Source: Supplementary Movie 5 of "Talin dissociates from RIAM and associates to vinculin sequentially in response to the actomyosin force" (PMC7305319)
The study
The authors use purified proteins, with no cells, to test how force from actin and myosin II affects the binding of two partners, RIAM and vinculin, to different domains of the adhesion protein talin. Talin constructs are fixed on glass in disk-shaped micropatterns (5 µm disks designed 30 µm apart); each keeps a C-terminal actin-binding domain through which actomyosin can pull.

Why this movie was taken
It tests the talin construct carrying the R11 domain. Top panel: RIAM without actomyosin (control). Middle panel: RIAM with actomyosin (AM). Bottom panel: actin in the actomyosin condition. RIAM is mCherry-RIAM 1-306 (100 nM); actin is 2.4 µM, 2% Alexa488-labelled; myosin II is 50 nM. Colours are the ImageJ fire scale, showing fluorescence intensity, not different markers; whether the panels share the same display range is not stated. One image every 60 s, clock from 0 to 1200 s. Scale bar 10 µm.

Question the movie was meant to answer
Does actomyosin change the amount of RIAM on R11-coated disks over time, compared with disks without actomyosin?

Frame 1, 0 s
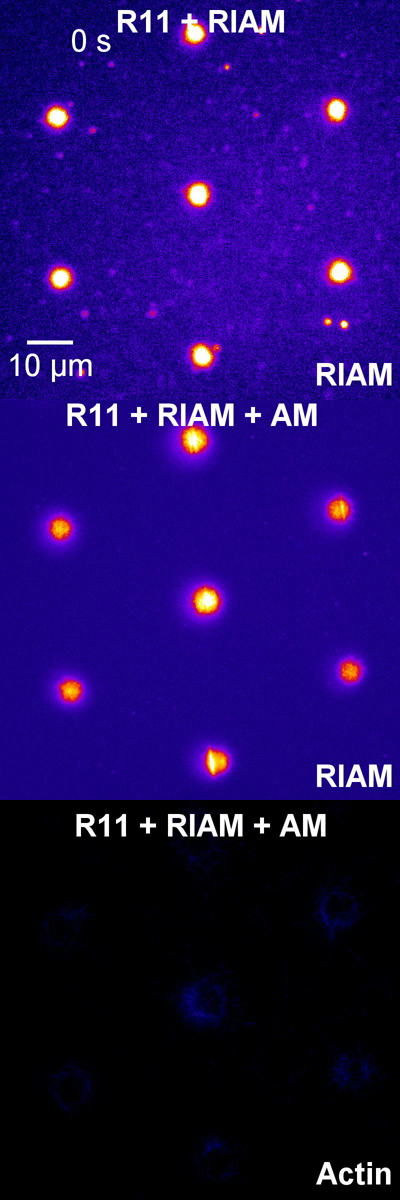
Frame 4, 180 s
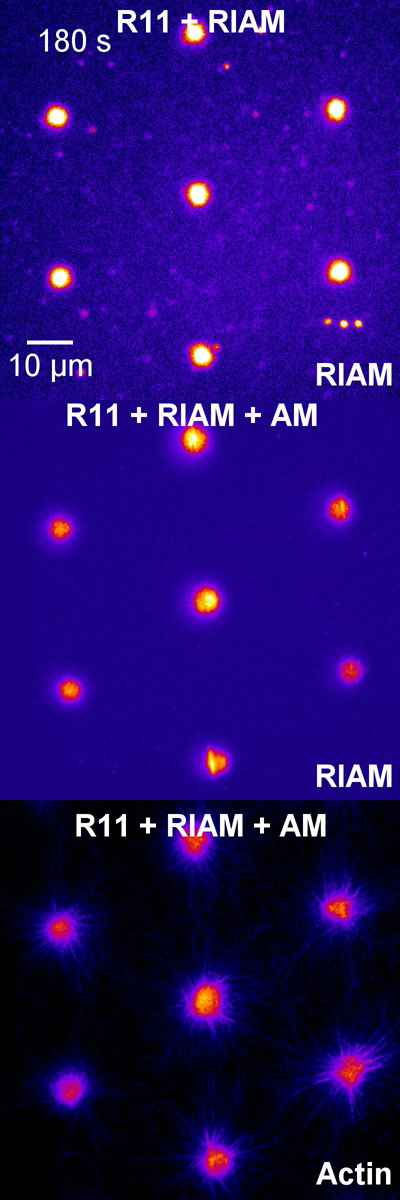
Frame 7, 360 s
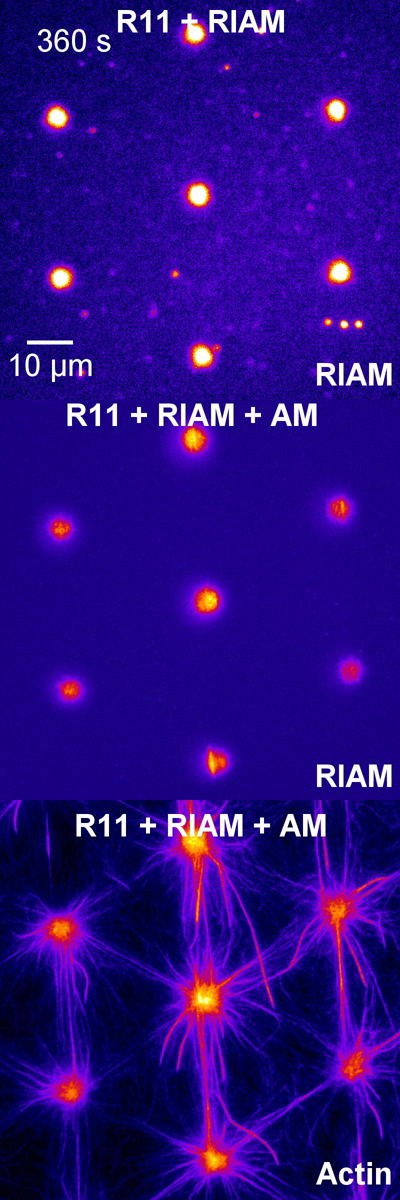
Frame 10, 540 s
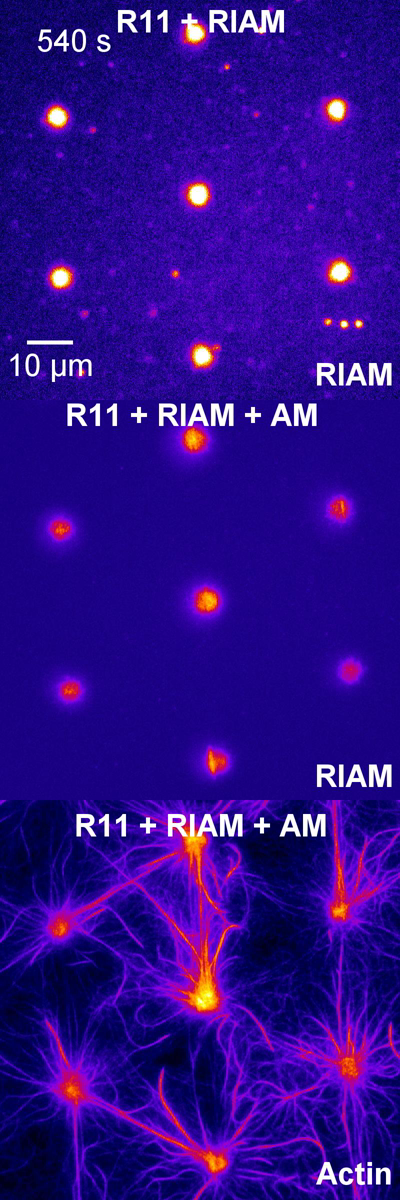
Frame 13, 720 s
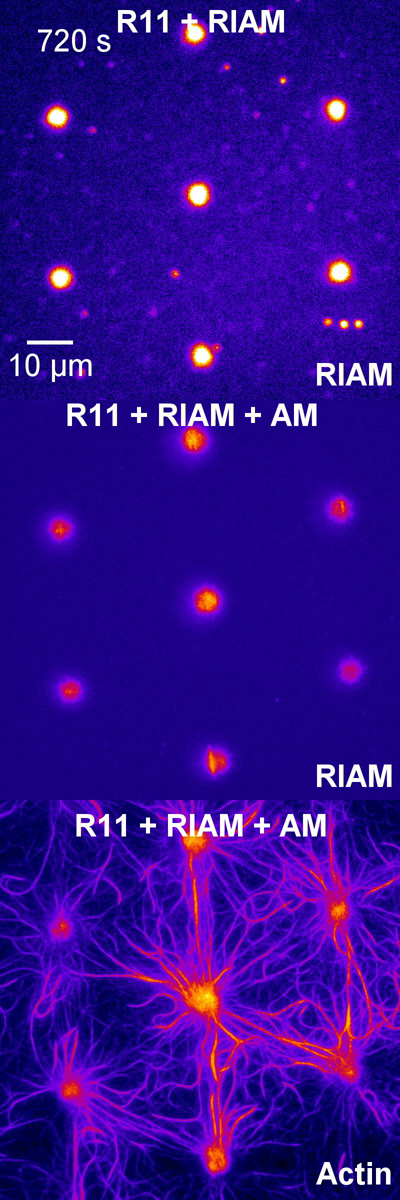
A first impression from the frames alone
RIAM leaves with the first short actin, before any cable bridges the disks. Seen: actin fills the disks between 60 and 180 s. By my earlier readings the disks keep their RIAM until about 60 s, have lost about a fifth by 180 s and about half of the final loss by 240 s. Bridging cables are obvious only from 300 s. On the upper right and central disks, the side where actin enters first loses RIAM first. Uniform bleaching would not follow actin in this way. Inference: short filaments and myosin within each disk pull open the weaker R11 bundles, so long tensed cables are not needed. Crowding or steric displacement by dense actin remains an alternative, because the control lacks both actin and myosin.

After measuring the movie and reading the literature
RIAM starts leaving before thick cables link disks
In one purified-protein movie, all 7 talin R11 disks had begun losing their bound RIAM as actin built up on them and before an obvious actin cable reached a neighbouring disk, a timing that the source paper already reports in essence, while what causes the loss on R11 is not tested by the movie.

RIAM is a talin partner found in young adhesions. Here talin's R11 domain is fixed on disks, loaded with fluorescent RIAM, and pulled by purified actin and myosin II. The first reader said RIAM leaves with the first actin, before cables join disks, and that it leaves first on the side actin reaches first.

Two things are not shown. The side-to-side order fails as proof: the central disk's 'late' half is mostly saturated, and in five other disks the difference, although in the expected direction in 5 of 5, is no larger than arbitrary axes give. The cause on R11 is also untested: no movie or figure has R11 with actin alone or with inactive myosin.

The whole-disk timing is real in this one R11 movie. Mean RIAM is unchanged at 60 s, then 0.91, 0.81, 0.75 and 0.69 at 120 to 300 s, ending at 0.51. In the last frame before its own obvious bridge, each of 7 disks had done 41-70% of its loss, at least half in 6 of 7. With a barely visible bridge as criterion this drops to 5-48%, with at least a tenth in 6 of 7 and half in none. So loss begins before bridging; that most of it precedes bridging depends on what counts as a bridge. Onset follows each disk's actin (rho 0.86), but half-times do not significantly (0.54), and actin leads RIAM in 7 of 7 or 4 of 7 disks depending on the levels compared.

On R1-R2-R3 the onset order repeats at 20 s sampling in two movies (rho 1.0, n=7; 0.94, n=6). On R7-R8 it does not clearly (0.50 to -0.18). The other R11 movie has three usable disks, too few. Control disks are saturated in the middle; their rims lose at most about 10%.

Local actomyosin activity is the best reading. Crowding is less likely, since R7-R8 disks gather bright actin with only 14% loss, though actin may stabilise that domain. Thin bridges could contribute after 180 s.

The paper already says that RIAM starts to leave R1-R2-R3 as soon as actomyosin accumulates, without bundles but with myosin, shows capped filaments with and without myosin, gives R11 half-times of 404 s for actin and 657 s for RIAM, and draws R11 as opening at low force, while leaving the R11 mechanism open. What remains is a small per-disk count. The deciding test is R11 with capped filaments, with and without active myosin, unsaturated, every 5 s.

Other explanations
1. Crowding or steric displacement by dense actin, about 0.12. For: loss tracks actin arrival; control lacks both proteins; untested on R11. Against: R7-R8 disks reach about 220 levels of actin with 14% loss (16-18% on two unsaturated disks), but display ranges may differ and R7-R8 binds actin itself, which may stabilise RIAM there; capped actin without myosin retains more RIAM on R1-R2-R3; no recovery as actin declines.
2. Myosin-dependent compaction, crosslinking or myosin binding without tension, about 0.18. For: reviewer 2 raised it; NEM-myosin was not run, blebbistatin was shown only for Vh on full-length talin and it also reduces actin build-up. Against: short capped filaments said to be too short to crosslink still work with myosin on R1-R2-R3.
3. Thin bridges or other long filaments carrying tension, about 0.25 as an important contributor. For: at 5 levels, bridges touch 5 of 7 disks by 180 s and filaments extend outward by 240 s. Against: loss began before that in 6 of 7 disks.
4. Bleaching, focus or dye quenching, about 0.03 as main cause. Against: shoulder, flat background, disk-specific onset, two different actin dyes, rims of control fall at most 10%.
5. Side-to-side order as saturation, drift or pre-existing gradient: certain contributor in the central disk, unresolved in others.

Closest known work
PMC7305319 (opened; source and nearest): same conclusion and a stronger myosin test on R1-R2-R3, plus R11 half-times. Left as new: only the count of R11 disks losing RIAM before their own bridge (7 of 7 obvious, 6 of 7 barely visible, one movie) and the per-disk onset correlation.
PMC8009661 (passages opened): talin-vinculin pre-complex without tension in nascent adhesions of cells; different partner and domain.
PMC12871151 (passages opened): enforced RIAM-talin engagement in cells; no actin-arrival timing.
Ciobanasu et al. 2014 Nat Commun (not found in search; known only from authors' reply): short capped filaments plus myosin suffice for vinculin binding; not RIAM.
PMC13752342 (abstract only): force-opened R11 exposes a self-association site.

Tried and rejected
Simple bleaching from time zero: rejected by shoulder. Unregistered half-disk test: biased by drift and saturation. Registered half-disk test, all pixels: no larger than angle-null. In Movie 4 all 7 disks had the expected sign at 60 s after first actin but only 4 of 7 at 120 s, with 5 of 7 disks at least 18% saturated. Unsaturated-only half test: 5 and 2 usable disks; a 5% injected loss in the two Movie 4 disks was recovered as about 4%, so the measure has the sensitivity but few cases. Pixel correlation of loss with 60 s actin: 0.90 (central), 0.76 (upper right), but -0.15 to 0.77 in the other five; inflated by smoothing and saturation. Pooled 65% before bridging: replaced by per-disk, last-unbridged-frame counts at four thresholds, which lowered it. Movie 8 averages: label overlap and saturation.

